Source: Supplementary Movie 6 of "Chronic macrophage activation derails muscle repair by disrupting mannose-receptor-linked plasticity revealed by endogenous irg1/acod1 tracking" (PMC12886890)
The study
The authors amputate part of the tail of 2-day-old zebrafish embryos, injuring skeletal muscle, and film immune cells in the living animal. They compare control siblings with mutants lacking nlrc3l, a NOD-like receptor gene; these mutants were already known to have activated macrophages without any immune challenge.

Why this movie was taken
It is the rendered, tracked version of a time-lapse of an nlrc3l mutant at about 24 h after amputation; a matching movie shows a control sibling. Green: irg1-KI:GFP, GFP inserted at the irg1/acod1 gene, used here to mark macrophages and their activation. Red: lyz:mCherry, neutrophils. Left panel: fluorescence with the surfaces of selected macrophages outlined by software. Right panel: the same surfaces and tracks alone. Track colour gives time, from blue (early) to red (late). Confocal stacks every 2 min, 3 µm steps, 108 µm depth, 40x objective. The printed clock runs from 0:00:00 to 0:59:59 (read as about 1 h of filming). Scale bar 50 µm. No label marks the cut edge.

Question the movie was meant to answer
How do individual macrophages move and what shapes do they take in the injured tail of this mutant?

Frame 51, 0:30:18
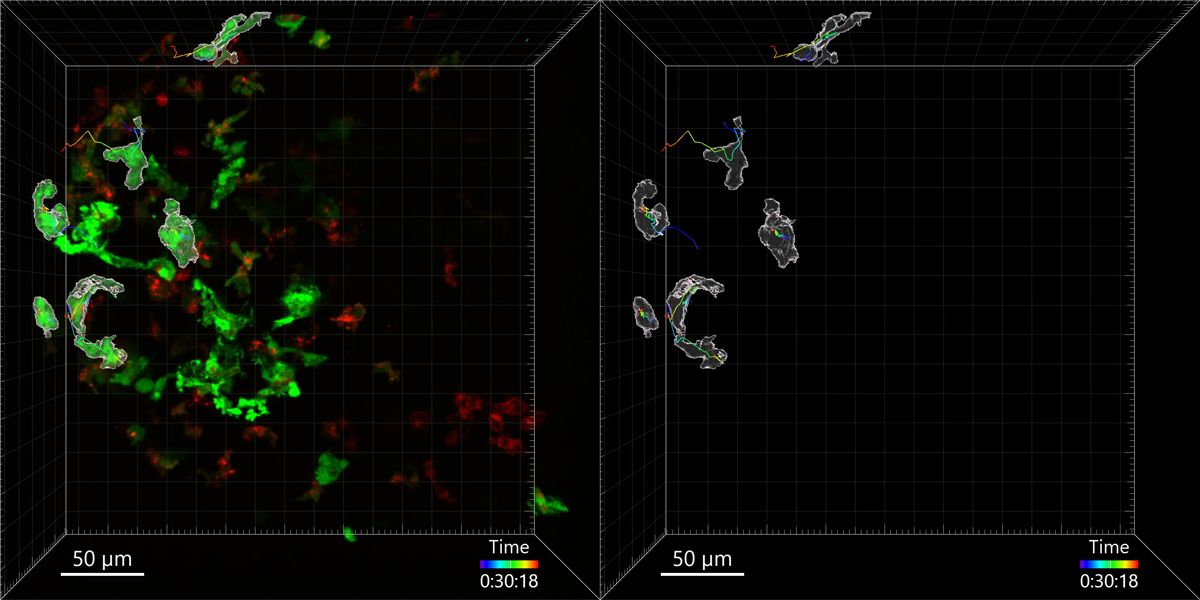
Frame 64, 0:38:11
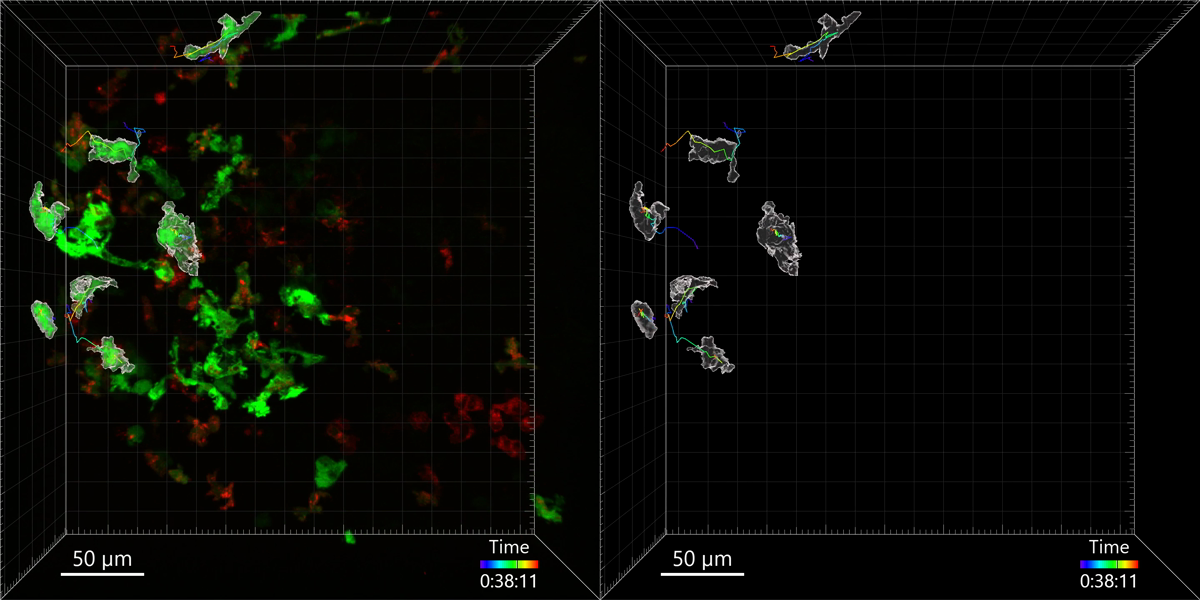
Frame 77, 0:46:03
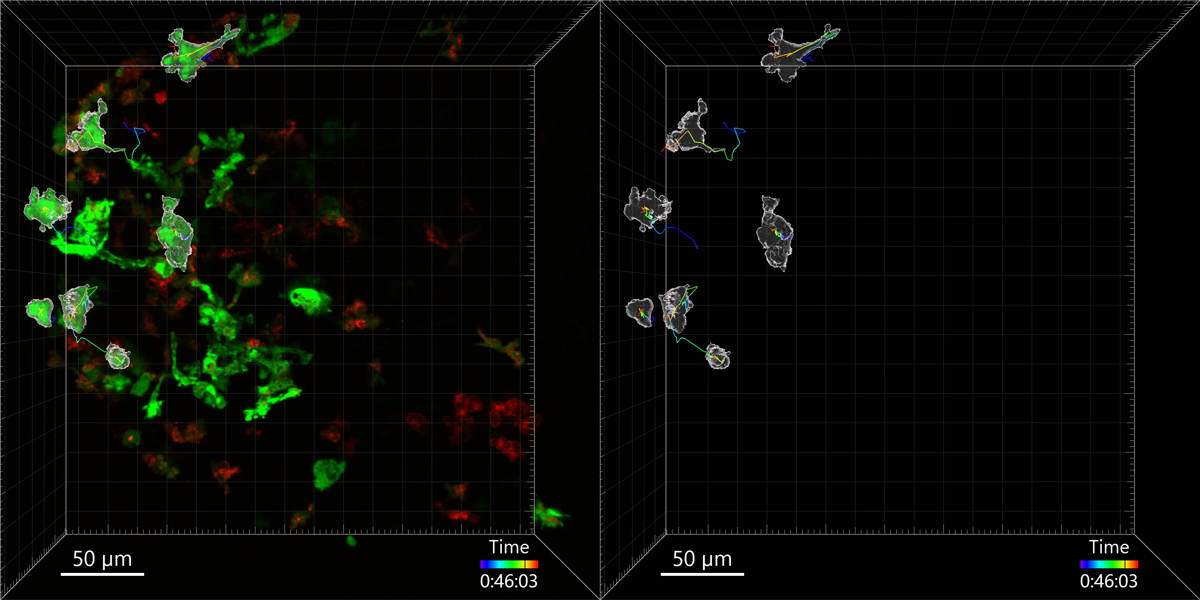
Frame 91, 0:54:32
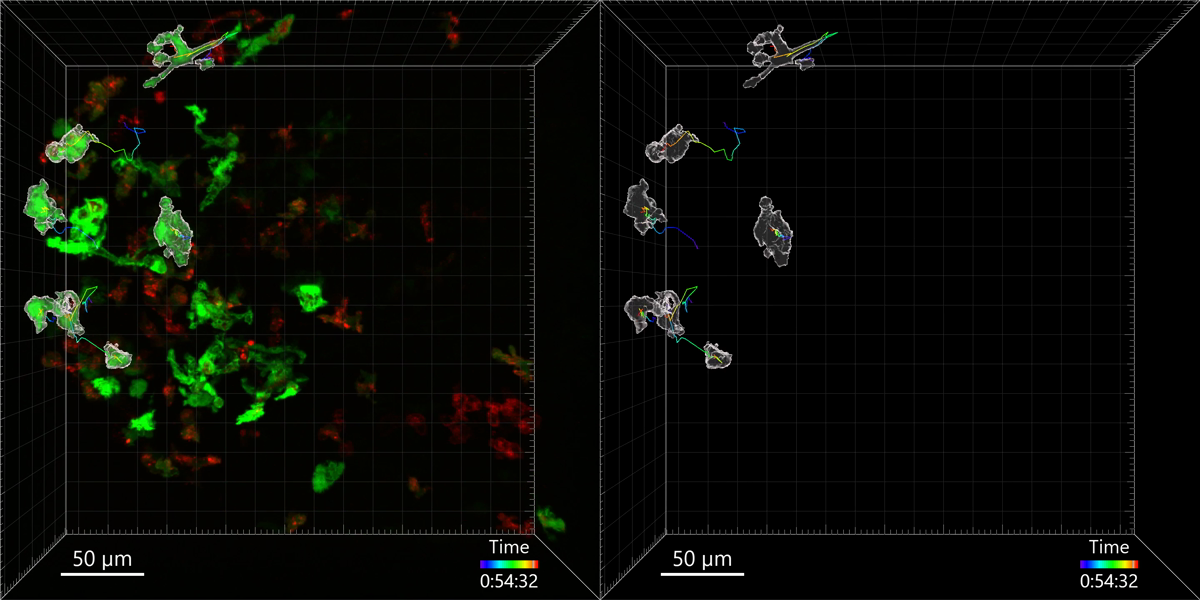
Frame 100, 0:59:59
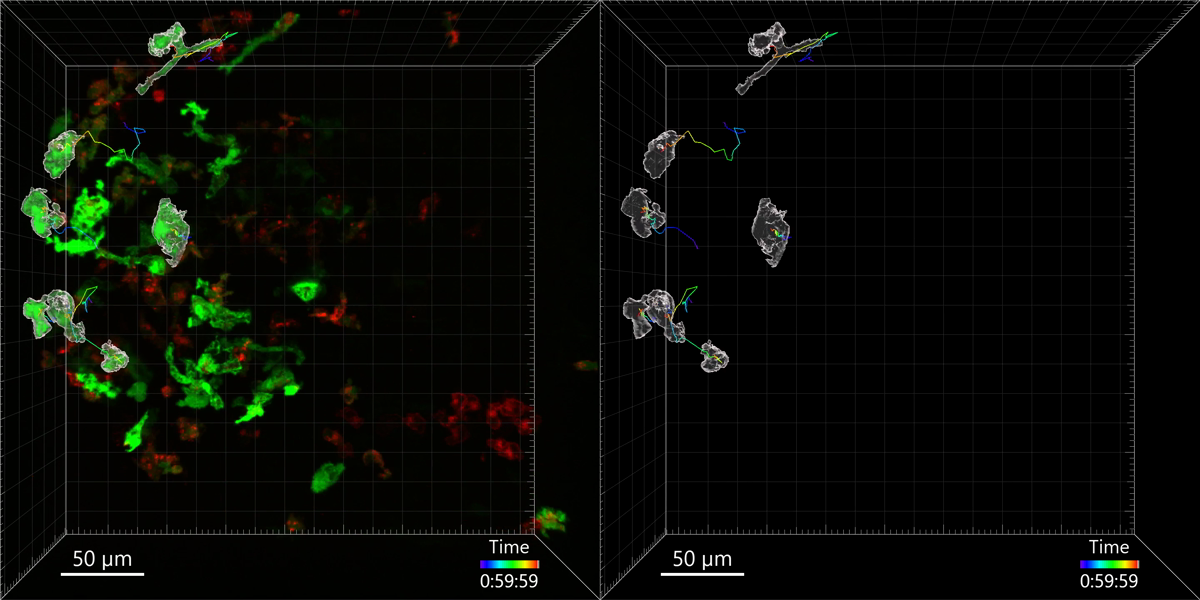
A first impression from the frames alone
A cell already carrying both GFP and mCherry enters from the trunk, lingers and leaves again. Seen: an elongated mixed-signal cell comes in from the trunk by about 32 min, stops and rounds or turns from about 42 min, then glides back out, about 45 µm in five and a half minutes. Known: wound neutrophils can reverse-migrate (PMC7604347). Inference: it carries GFP before any contact visible in this field. It may therefore have visited the wound earlier, taken up GFP material elsewhere, or be a neutrophil with irg1 on systemically in this mutant. If so, an activation reporter would be travelling into and out of the wound rather than being acquired there.

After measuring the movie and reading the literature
Neutrophil-like cell arrives and leaves already carrying reporter
In an injured zebrafish mutant, one fast neutrophil-like cell that already carries an activation reporter comes in from the trunk side, loops about for under half an hour and leaves, which fits the paper's own finding that this mutant's neutrophils can carry the reporter; where the cell gained it is not shown.

First, what could not be tested: there is no mpeg1 channel, no single optical section, no GFP-negative fish and no record of the cell before it enters. Cell type, source of the GFP and earlier history are therefore inferred. The claim concerns one cell in one recording.

That cell is real. In Movie 5, the raw companion, a cell with irg1-GFP and lyz:mCherry is absent at 30 min, present at the trunk-side edge at 32 min, loops above the immobile mCherry cluster, and is back at the edge, clipped, by 58-60 min. Both colours share one outline through every turn. Immobile mCherry cells in the same field have a green/red ratio near 0.09; this cell has 0.56-0.79, without a rise during the visit. The nearest bright GFP cell is 79-102 µm away at 14 of 14 time points. It arrived with its GFP. It does not stop, as the first reader wrote, but moves at 6.0 µm/min on average; two bright GFP cells in the field move at 0.36 and 0.94.

The best reading is a neutrophil with its own low irg1 reporter (about 75%). The source paper shows GFP in mutant lyz+ neutrophils without injury (Fig. 2i), more after amputation (Fig. 4d, Supp. Fig. 11), and neutrophil clusters among sorted GFP+ cells (Fig. 7). Weak green is common among lyz+ objects here: 13-20 of 16-25 per time point in the mutant, 1-4 of 4-8 in the control, with different display gains.

Several measurements speak against calling the cell ordinary. On the trunk side 0 or 1 of 4-9 objects per time point is as green. Green falls with distance from macrophages, though projection overlap can cause that. And the paper ties neutrophil irg1 mostly to injury: uncut mutant neutrophils are dim (Fig. 4d), and its scRNA neutrophils come almost only from injured fish, with no uncut mutant sampled (Fig. 7). So baseline expression alone is a weak account; injury probably matters, whether through a systemic signal or a wound visit.

A wound visit is not seen. The cell came from the trunk and never reached the macrophage crowd. Reverse migration is known in zebrafish (PMC4661044; PMC7604347) and stated for wild type in the source, but a state learned at the wound and carried back remains a 15-20% possibility. What is new is only this one path.

A side point: the text calls reporter-positive neutrophils rare (10.7%, bright cut-off, 20 hpa), while Fig. 4d plots about 43% at 24 hpa.

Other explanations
1. Neutrophil that switched irg1 on at the wound, left before filming and came back (about 20%). For: injury raises neutrophil GFP; G/R falls with distance from bright macrophages (rho -0.34 mutant, -0.48 control); reverse migration is established (PMC4661044, PMC7604347). Against: no prior visit in 30 min of earlier film; systemic induction suffices; the gradient can come from projected green overlap and sightings are not independent.
2. Macrophage or hybrid cell with mCherry (about 12%). For: red is patchier than green; mpeg1+ neutrophils exist (PMC7604347); no mpeg1 channel. Against: speed, dim green.
3. Neutrophil carrying ingested GFP (about 8%). For: earlier uptake is not excluded. Against: diffuse green, no contact in view.
4. Autofluorescence, bleed-through or overlapping cells (about 5%). For: no GFP-negative fish; the cluster control covers bleed-through but not autofluorescence of activated motile cells. Against: G/R six times the cluster or more; shared path for 28 min.

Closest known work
Nearest: PMC12886890 (source, opened): same mutant, reporter and recording; reports irg1-GFP in mutant neutrophils. What is left as new: only the path of one such cell.
PMC4661044 (opened, passages): wound neutrophils marked by photoconversion reverse-migrate, with activated shape and normal speed. Differs: proven wound history, no irg1.
PMC7604347 (opened, passages): reverse migration after heart and tail injury, and an mpx+ mpeg1+ neutrophil subset with ingestion excluded. Differs: mpeg1 reporter, not irg1 or this mutant.
PMC9110401 (opened, passages): nlrc3l mutants express irg1 unchallenged, assigned to macrophages. Differs: no irg1+ neutrophils in the passages read.
PMC9686117 (search result only): review of neutrophil reverse migration.

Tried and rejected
Bleed-through: argued against by the red-only cluster, though no GFP-negative fish exists. Two overlapping cells: rejected by shared outline and path. Acquisition in view: no rise in G/R, no bright GFP cell within 79 µm in projection. Frame interpolation: 31 time points repeated. First segmentation merged the cell with the ruler or cluster at some times; a ratio filter was added. An earlier control fraction used a cut-off taken from the cluster and is not used. The same-movie speed check uses nearest-centroid links of two GFP cells and is approximate. Mutant against control G/R is qualitative only. Eight literature searches returned no title or opening showing tracked irg1+ neutrophils in zebrafish.

